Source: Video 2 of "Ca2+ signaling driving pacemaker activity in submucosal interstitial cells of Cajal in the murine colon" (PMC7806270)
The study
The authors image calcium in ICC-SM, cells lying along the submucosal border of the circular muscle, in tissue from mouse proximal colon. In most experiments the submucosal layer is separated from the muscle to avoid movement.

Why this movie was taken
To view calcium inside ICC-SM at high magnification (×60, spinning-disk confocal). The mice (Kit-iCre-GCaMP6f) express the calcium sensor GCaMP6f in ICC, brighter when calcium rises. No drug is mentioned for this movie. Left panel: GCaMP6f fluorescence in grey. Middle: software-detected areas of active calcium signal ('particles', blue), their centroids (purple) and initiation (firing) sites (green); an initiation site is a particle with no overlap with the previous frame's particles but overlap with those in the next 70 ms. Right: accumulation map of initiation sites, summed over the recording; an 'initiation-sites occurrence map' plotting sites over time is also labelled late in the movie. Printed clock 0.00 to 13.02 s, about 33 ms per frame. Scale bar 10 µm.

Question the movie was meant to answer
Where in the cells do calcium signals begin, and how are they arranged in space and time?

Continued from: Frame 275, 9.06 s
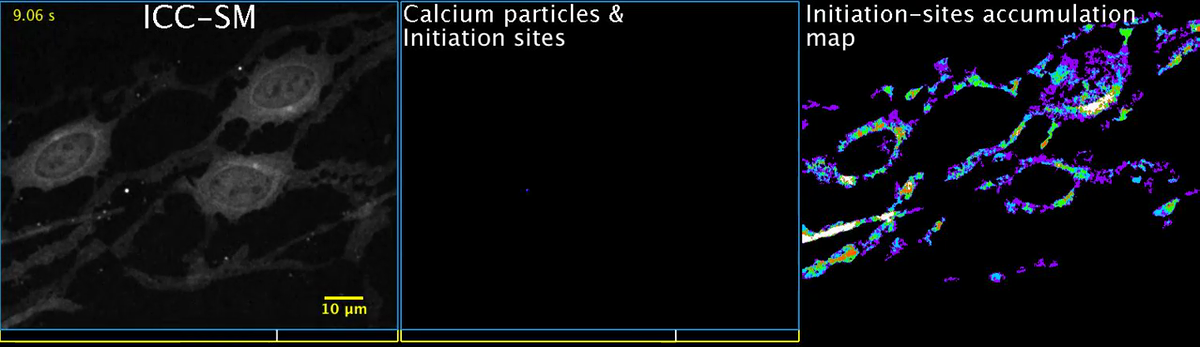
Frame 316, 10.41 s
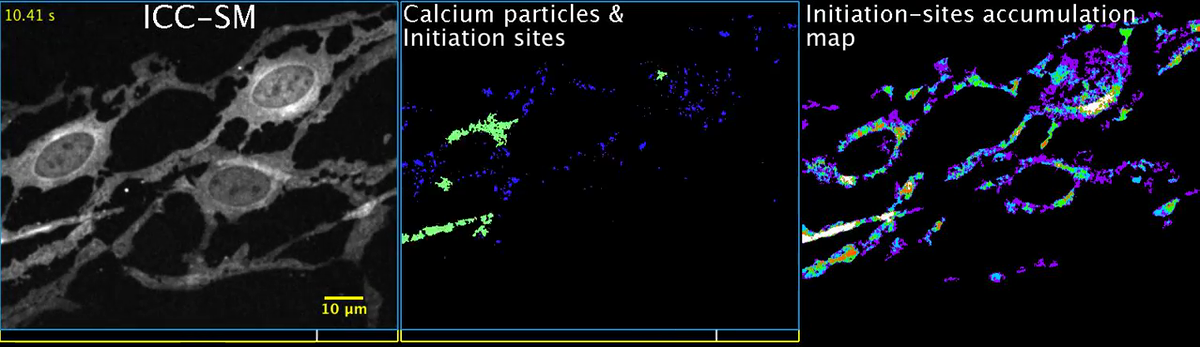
The ICC-SM network rests until about 10.25 s, then fires its fourth transient: by 10.41 s GCaMP6f is bright in cell bodies and processes across the field. A slight upward creep in the left and upper right cells and upper processes again precedes it. Onset falls about 3.3 s after the third. Three similar intervals strengthen the case for a pacemaker rhythm near 18 per minute, with quiet pauses rather than independent local flickering between events.

The first large initiation sites here lie along the left cell's upper margin and the lower left process, while the upper right cell carries mostly scattered particles. GCaMP6f agrees: the left processes reach half of their rise about 30 to 50 ms before those on the right, and the left cell about one frame before the upper right cell. A left-side lead, smaller between the cell bodies in the first two transients, has now appeared in all four. It could mark a depolarization arriving from that side, since a spread this fast is more likely electrical than a diffusing calcium wave.

The lower left process is the map's strongest hotspot, and its early rise here suggests fragmentation alone does not explain that rank. The left and third-cell nuclei trail their bright surroundings clearly and the upper right one slightly, fitting delayed calcium entry. The map has not yet added this event.

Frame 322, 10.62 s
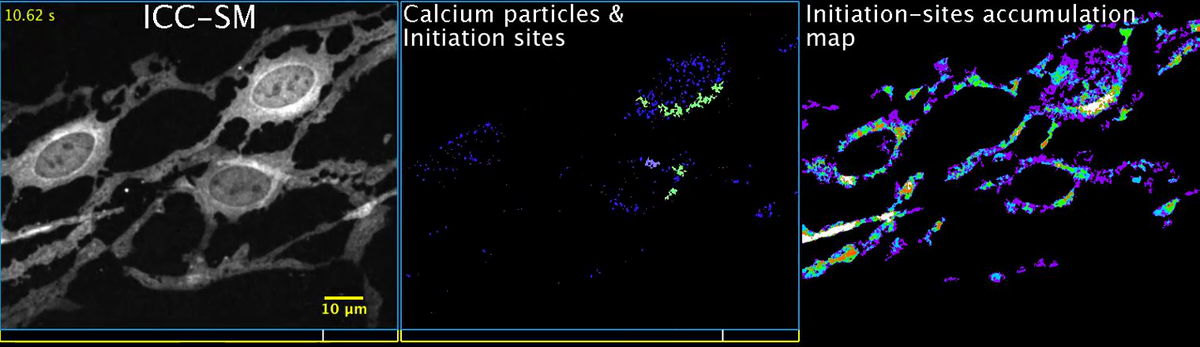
The ICC-SM network finishes the rise of its fourth transient and reaches its peak, repeating the earlier sequence. By 10.44 s new sites appear on the strand between the cells, the upper right cell body and processes beyond it, and by 10.47 s these have joined the left cell's activity. One frame separates the left-side lead from activity across the field, too fast for ordinary diffusion-driven spread and again favouring shared depolarization.

The third cell's edge band is active by 10.47 s, but its perinuclear cytoplasm forms a ring around an unmarked nucleus only by 10.50 s. GCaMP6f in that cytoplasm rises within a frame of the upper right cell and by a similar proportion, so the marked delay probably comes mostly from slower threshold crossing in a dimmer cell. Calcium is still filling its nucleus and the left cell's.

Marked activity collapses by 10.62 s while GCaMP6f stays bright. The upper right cell's lower rim is again labelled as initiating late, although already active at 10.56 s and without a visible flash. Its hotspot in the map, not yet updated, therefore probably reflects bright cytoplasm fragmenting last more than a preferred release site.

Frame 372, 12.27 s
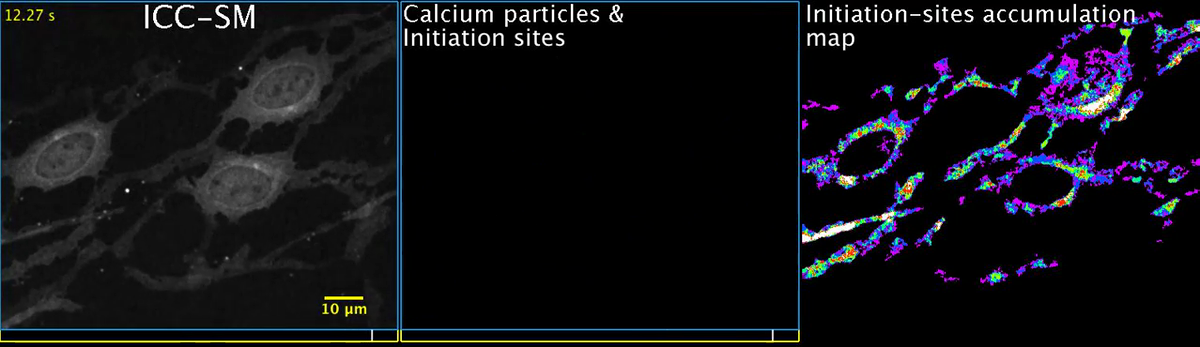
The ICC-SM network ends its fourth transient, clears calcium and returns to rest. GCaMP6f remains near its peak in the cell bodies at 10.86 s while the processes have begun to fall; by 11.16 s the processes have lost about half of their rise and the bodies about a quarter to a third, and the network nears baseline by about 11.7 to 12.0 s. This order has followed all four transients, fitting shared repolarization and faster clearance where surface-to-volume ratio is high. Calcium stays up longer than before in the left and upper right cell bodies, about 0.9 to 1.05 s at half height against 0.8 to 0.9 s.

The left and third-cell nuclei lag most: both keep brightening until about 11.2 s as the processes fade, match or exceed their cytoplasm by 11.43 s, then dim. This repetition supports slow nuclear exchange over an independent event.

The map has added the fourth event at 10.77 s, mostly raising counts at existing places and adding small low-count patches at the margins. Sites therefore recur across cell bodies and processes, although fragmentation still weakens the ranking of hotspots. No cell fires in the pause through 12.27 s; at the earlier spacing, the next onset would probably fall after the recording ends.

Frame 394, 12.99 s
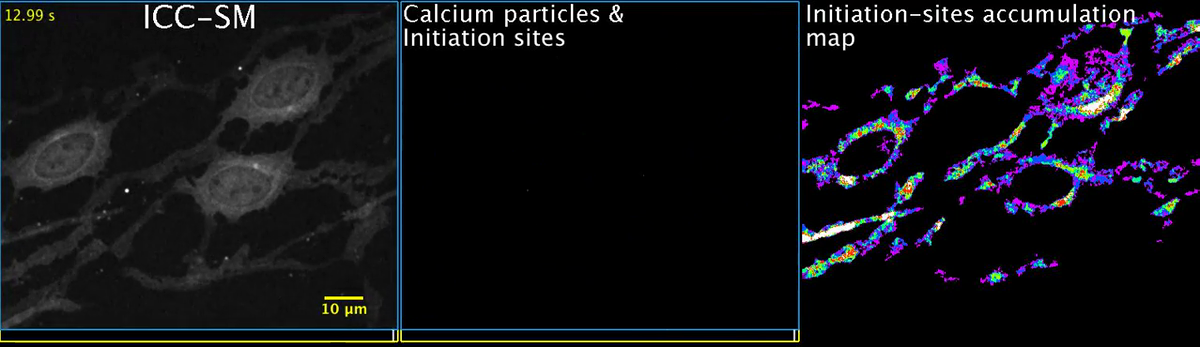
The ICC-SM network stays at rest through 12.99 s, with no cell body or process firing. GCaMP6f is still settling slightly in the left and upper right cells, and the creep that preceded earlier onsets has not appeared. The faint, scattered specks marked as particles match no local brightening and are probably noise, and the accumulation map gains no sites. The fourth onset was near 10.3 s, so at the earlier spacing of about 3.2 to 3.3 s this silence is expected; it neither adds an interval nor breaks the rhythm.

Over the whole recording the third cell's resting signal has roughly doubled while that of the left and upper right cells has fallen by about a third. A slow drift in focus probably explains this, so its growing prominence should not be read as recruitment.

Across the four transients, calcium signals began almost together at many places around cell bodies and along processes, separated by quiet pauses. That favours distributed sites synchronized by a shared depolarization over a single focus. The few clearly local events rode on the first two decays. The ranking of hotspots stays uncertain because of threshold and fragmentation effects. With no drug given, the recording cannot separate voltage-gated calcium entry from store release, or show what sets the pause.

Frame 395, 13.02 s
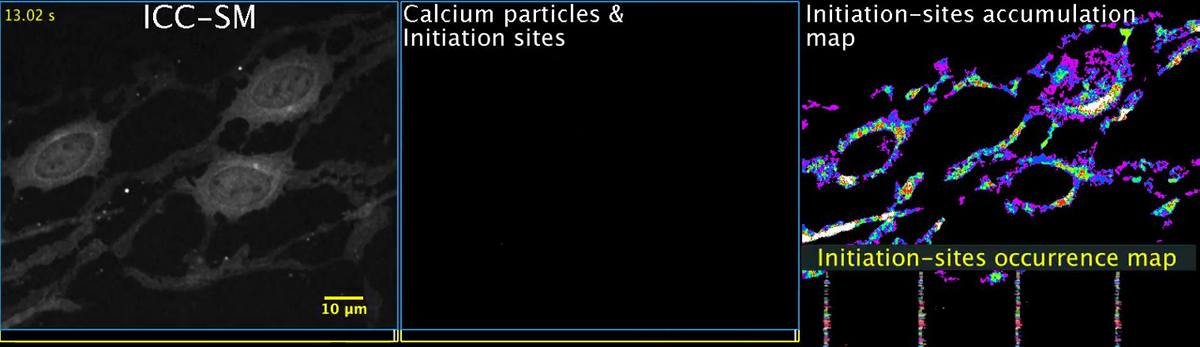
The ICC-SM network is still at rest: GCaMP6f is unchanged, and no cell body or process carries marked activity. What is new is the occurrence map, which summarizes the whole recording rather than this moment.

Initiation sites collapse into four narrow bands, with almost nothing between them. If the horizontal axis spans the recording, the bands fall near 0.8, 4.0, 7.15 and 10.5 s, just after the four onsets, and their spacing is nearly even at 3.1 to 3.3 s. This supports a rhythm near 18 to 19 per minute and shows that the quiet pauses hold across the field. The few stray points, near 1.5 and 4.5 to 4.7 s and just after the third band, lie close to marks made during the decays, including the local events in the far-right process and at the third cell's edge.

Each band stacks many rows, probably separate sites, firing within roughly 0.2 to 0.3 s. Many distributed sites synchronized by shared depolarization, probably through voltage-gated calcium entry, remain the best explanation; independent local release should have scattered points through the pauses. Single cycles cannot reveal what sets the interval, and threshold crossing may still exaggerate the number of sites.

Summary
ICC-SM are pacemaker cells joined in a network along the submucosal face of the colon's circular muscle. Here they alternated between rest and four nearly synchronous calcium transients, beginning near 0.55, 3.75, 7.0 and 10.3 s, about 18 to 19 per minute. Each time, GCaMP6f rose through cell bodies and processes within roughly 0.1 to 0.2 s, stayed above half height for about 0.7 to 1 s, then returned to rest, processes first. All three cells took part. The third looked weak because it was dim, probably from focus or sensor content; its proportional rise matched the others'. No cell visibly fired in the pauses, although the baseline crept up slightly in two cells and the upper processes before the second, third and fourth transients, from calcium or from slight tissue movement.

Depolarization shared through gap junctions, opening voltage-gated calcium channels, probably synchronizes the network, perhaps with ER release adding to the rise. In pacemaker-like ICC of the mouse anal sphincter, blocking L-type channels or Ano1 turns such global transients into asynchronous local ones (PMC7316801). Repolarization would then let SERCA and plasma-membrane pumps and exchangers clear the calcium. This movie records only calcium, so these mechanisms are inferred here.

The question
The movie answers this partly. Calcium signals begin at many places, around cell bodies and along processes, with no single consistent focus (accumulation map, 4.23 to 13.02 s). Their timing is clear: initiation sites cluster into four brief, nearly evenly spaced events separated by silence (0.72–0.96, 3.87–4.14, 7.08–7.29 and 10.41–10.62 s; occurrence map, 13.02 s). A few local events follow, during decay.

The true release or entry sites remain uncertain. The detector lags the visible rise, as at 3.84 s, labels broad areas as initiation, and relabels fragments of fading activity (4.05, 7.23 and 10.62 s). Bright regions also cross threshold first, so dim cells are undercounted and the hotspot ranking is unreliable.

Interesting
1. The left and third-cell nuclei peak about 0.25 to 0.6 s after their cytoplasm; the upper right one lags little. The third's still brightens at 4.50 s as processes fade. Slow nuclear exchange could extend calcium signals to transcription. The lag is clear, its function speculative. Nuclear- and cytoplasm-targeted sensors with fast line scans would test it.

2. Local events ride on two decays: a far-right process brightens by about 40% at 1.2–1.4 s while its neighbour fades, and the third cell's upper edge brightens again at about 4.3–4.7 s. These are probably store release while the shared depolarization wanes, and they best show that single sites can fire alone. Confidence is good for the events, low for the mechanism. Blocking voltage-gated channels, then IP3 or ryanodine receptors, should separate local from shared firing.

3. The left side leads in all four transients, the left cell by about 10 to 35 ms over the upper right cell, with the upper left processes earliest. A depolarization arriving from that side is possible, but thin processes also fill fastest; confidence is moderate for the lead, low for its cause. Faster imaging with voltage dye over a wider field would show the direction of spread.

